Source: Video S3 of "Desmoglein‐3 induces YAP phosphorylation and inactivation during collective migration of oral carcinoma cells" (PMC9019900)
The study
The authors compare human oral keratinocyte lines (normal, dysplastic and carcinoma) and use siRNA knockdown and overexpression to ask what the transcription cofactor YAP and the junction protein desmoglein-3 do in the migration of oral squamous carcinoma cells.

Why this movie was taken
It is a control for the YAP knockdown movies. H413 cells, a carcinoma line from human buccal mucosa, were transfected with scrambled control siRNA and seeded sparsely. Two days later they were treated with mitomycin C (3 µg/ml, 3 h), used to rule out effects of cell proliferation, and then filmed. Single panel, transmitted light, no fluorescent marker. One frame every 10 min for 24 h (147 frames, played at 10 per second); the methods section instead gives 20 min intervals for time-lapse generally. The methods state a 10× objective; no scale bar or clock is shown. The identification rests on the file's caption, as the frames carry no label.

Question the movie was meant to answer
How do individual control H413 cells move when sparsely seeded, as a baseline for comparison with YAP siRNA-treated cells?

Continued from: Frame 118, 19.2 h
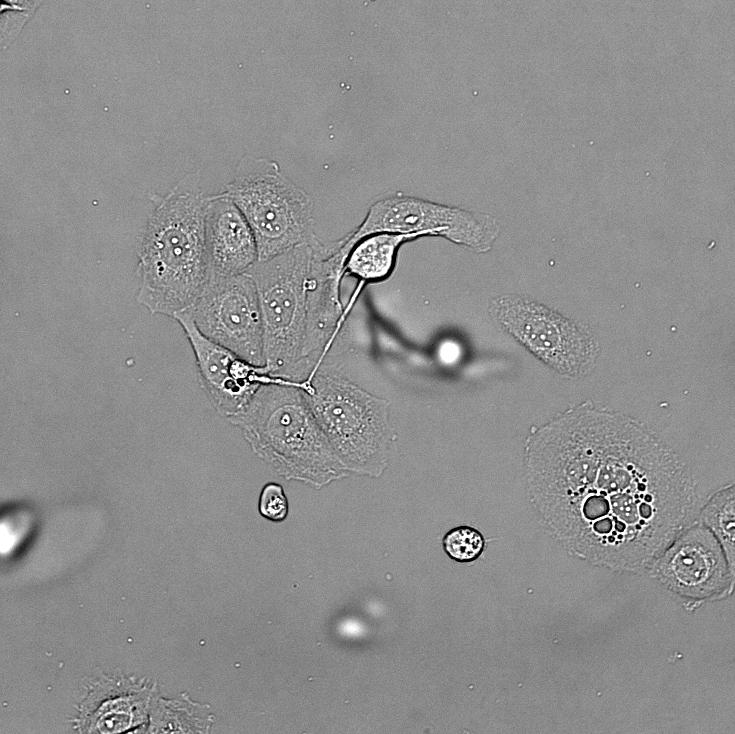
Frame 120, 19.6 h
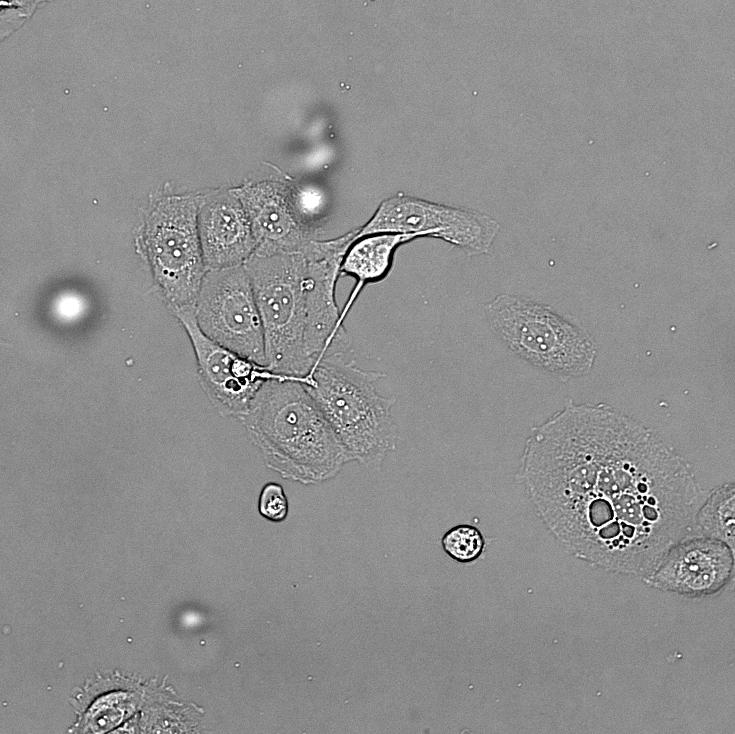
The upper cell pulls in its outward lamella, and the inner cell beside it reaches the free edge. The upper cell is still fanned out at 19.4 h; by 19.6 h its free margin has drawn in, leaving a fine strand, probably a retraction fibre, while the formerly lens-shaped cell has become a polygon at the sheet's edge. That cell was already broad while the upper cell was still fanned out, so release from squeezing by the upper cell cannot be the main cause; active spreading of its own probably contributes. Leadership at the edge is therefore unsettled.

Other cells also withdraw protrusions. The released cell puts out a ruffled flank by 19.4 h and loses it by 19.6 h, almost in place. The multinucleate cell's neighbour replaces its ruffled outer lamella with a smooth, tapered outline, and the lower right-hand cell's margin becomes spiky. Such speed suggests myosin contraction with adhesion release; any shared trigger is unknown.

The stretched cell and its process hold, as does the nucleus-free lamella that links the sheet to the uppermost cell.

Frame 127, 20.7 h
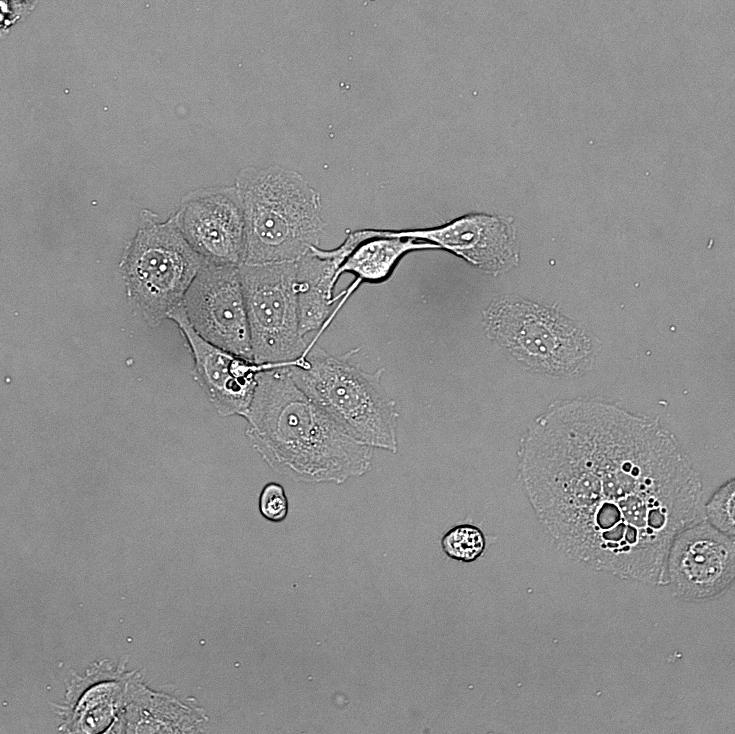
The uppermost cell polarises away from the sheet, and its rear becomes a tail. Its nucleus moves outward behind a ruffled lamella while the body behind thins, mostly after 20.1 h, into a narrow neck over the stretched cell. The upper edge of its link to the sheet is reduced to forked tips, while the nucleus-free lamella below still lies against the inner cell; an adhesion is probably peeling off under contraction, though full release is not clear. The stretched cell flattens and lengthens beneath the neck, perhaps pulled along it, while its long tail and bent process hold. At 20.5 h a fine extension joins the uppermost cell's front to a corner of the released cell, but the touch is gone by 20.7 h.

The upper cell's withdrawal was only a brief pause: it protrudes again by 19.7 h, then ruffles and partly retracts before fanning out by 20.7 h. The inner cell beside it keeps most of its area although the upper cell has spread again, which supports active spreading. The outermost left-hand cell shortens and shifts outward, opening a notch in the free edge, which may have given it room.

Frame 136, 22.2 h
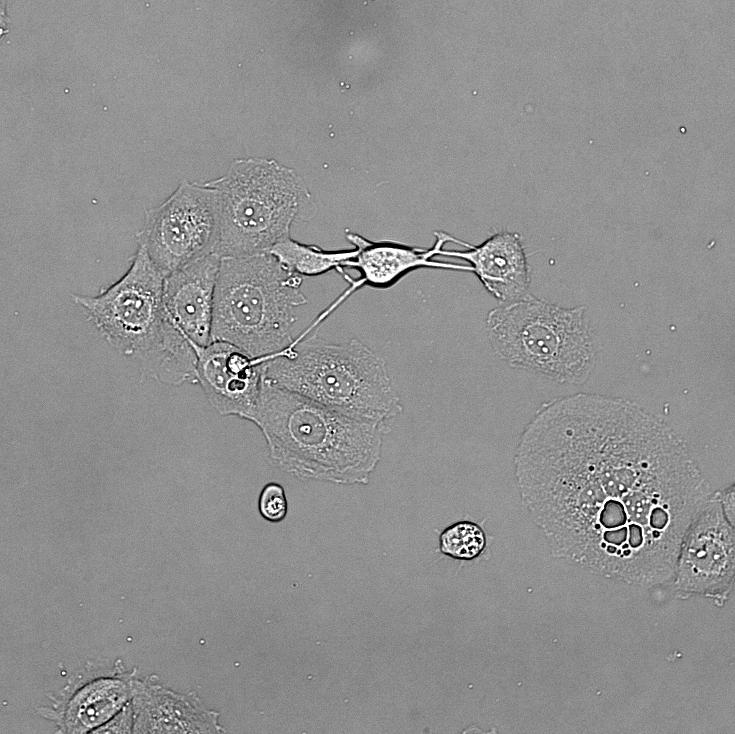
The linking lamella contracts into a suspended bridge, so the sheet's connection to the uppermost cell becomes a chain under apparent tension. Between 21.2 and 22.0 h it peels from its flat position, thickens and swings into line with the stretched cell, still gripping the sheet through a splayed end. It shows no nucleus, and both inner cells keep theirs within the sheet, so it is probably the trailing part of the uppermost cell, or of the stretched cell, rather than a third cell. Myosin contraction and loss of substrate adhesion probably drive this, while contacts with the sheet hold. The neighbouring inner cell broadens into the vacated space.

The uppermost cell keeps pulling outward, and its single neck opens into several taut strands, some perhaps belonging to the stretched cell. Its front meets the released cell again at about 21.4 h and the two now stay touching, about 14 hours after that cell broke free. Release was therefore not permanent, although a mature junction cannot be judged here.

The outermost left-hand cell changes from broad to pointed, extending a tapered outward arm by 22.0 h. The bent process holds, and the multinucleate cell stays broadly spread.

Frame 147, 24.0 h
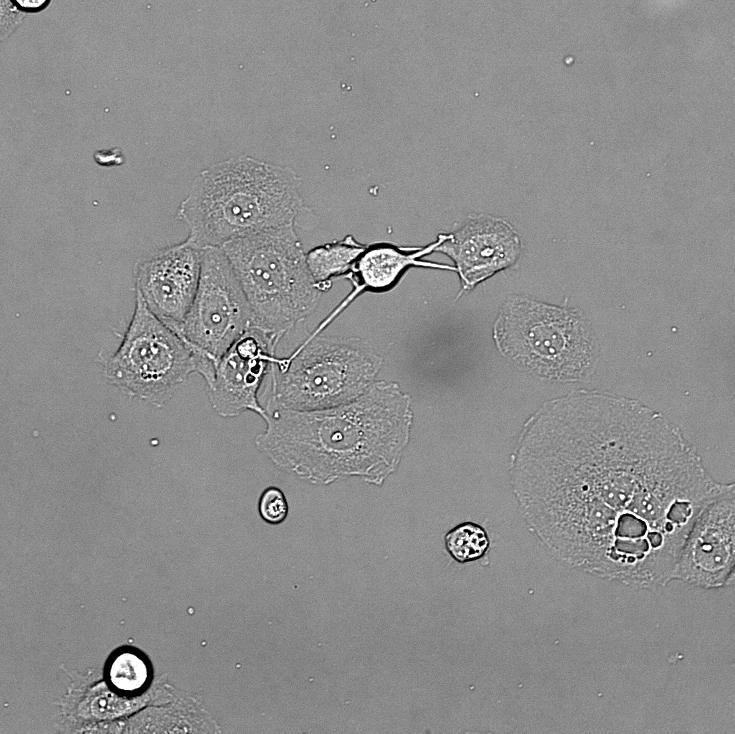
The suspended chain shortens, and the uppermost cell's outward run partly reverses. The bridge's splayed grip on the upper cell is gone by 23.0 h, and it shortens into a blunt, nucleus-free block; whether it still touches the inner cell is unclear. The stretched cell rounds up again. The uppermost cell stops advancing at about 22.5 h and moves back as the strands shorten, giving up about a quarter of the distance gained since 19.2 h. Its contact with the released cell is lost after 23.7 h, so that reunion lasted a little over two hours. Contraction of the chain with weak grip ahead probably explains this.

The sheet turns slightly about its middle: left-hand cells move down, the right-hand inner cell moves up, and the outermost cell loses its pointed arm. The lower cell slides outward along its partner, leaving only a narrow neck to the vacuolated cell. The bent process still holds.

The round cell newly lying over the lower-left group was carried in, so its roundness need not be mitotic. Over 24 hours, these control cells mostly exchange neighbours and repolarise; lasting solo migration is not seen.

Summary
H413 cells crawl by cycling between lamellar protrusion and contraction while staying coupled through contacts that hold, slide or break. Many cells retracted within the first 0.3 h, then protruded in new directions by 0.8 h. The right-hand group advanced as a unit by 1.3 h, met the left-hand group at about 2.5 h, and had merged with it by 4.9 h, with cells intercalating. One lagging cell broke free at 7.1–7.2 h, then repeatedly spread and contracted almost in place.

From 11.7 to 19.2 h the sheet spread at its free edge as inner cells moved up behind, and leadership passed between cells. The stretched cell kept a long process for 24 h, but from about 3.1 to 8.7 h its thick part stopped short of the vacuolated neighbour and at most a faint strand joined them. After 20 h the uppermost cell pulled outward, trailing strands and a nucleus-free lamella, then gave back about a quarter of its run by 24.0 h. Rac-driven actin assembly, myosin contraction and junctional coupling probably underlie this, but no molecule was visible. No completed division was seen.

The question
Partly answered. The control cells are active but poorly persistent: they ruffle, contract and repolarise within tens of minutes, and most displacement occurs in groups or by neighbour exchange. The best individual case is the released cell, whose nucleus stays within about one nuclear length from 8.5 to 24.0 h despite constant shape change. It is alone for most of that time, touching the uppermost cell at 20.5 h and from 21.4 to 23.7 h. The multinucleate cell spreads without travelling, though it keeps a neighbour. The compact former spindle cell hardly spreads.

With so few solitary cells and no scale bar, a calibrated speed or a population persistence cannot be given. The matched knockdown movie (Video S4) also shows mostly colonies in the frames sampled, so any effect of YAP needs many tracked cells and a protein-level check.

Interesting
1. The stretched cell's process lasts 24 h, and its tail straightens when a side strand fails at about 12.0 h. It may be a junctional tether or an unfinished cytokinetic bridge. I am fairly confident of tension in the tail, less so beyond the bend, and unsure of origin. Late on it ends at a granular round body lodged in or on the vacuolated cell, possibly an engulfed cell. Laser cutting would test tension; staining for F-actin, keratin, tubulin, desmoglein-3, midbody and lysosomal proteins would test identity.

2. The multinucleate cell's largest vacuoles grow from 8.5 h to the end, with a dip near 15 h, while it keeps spreading. They could be macropinosomes or swollen endolysosomes. Vacuolated cells also appear in the YAP-siRNA movie and the vector control (Video S7), so this is not special to this dish; mitomycin C is common to all three. The growth is clear, the cause a guess. Fluorescent dextran, LAMP1 imaging and untreated cells would help.

3. A tailed cell rounds by 1.6 h, shows a plate-like bar on and off from 1.8 to 3.5 h, then drifts off without visible cleavage. Mitotic delay after mitomycin C is plausible, with moderate confidence; such losses could bias tracking. Histone and tubulin reporters, with and without the drug, would test this.

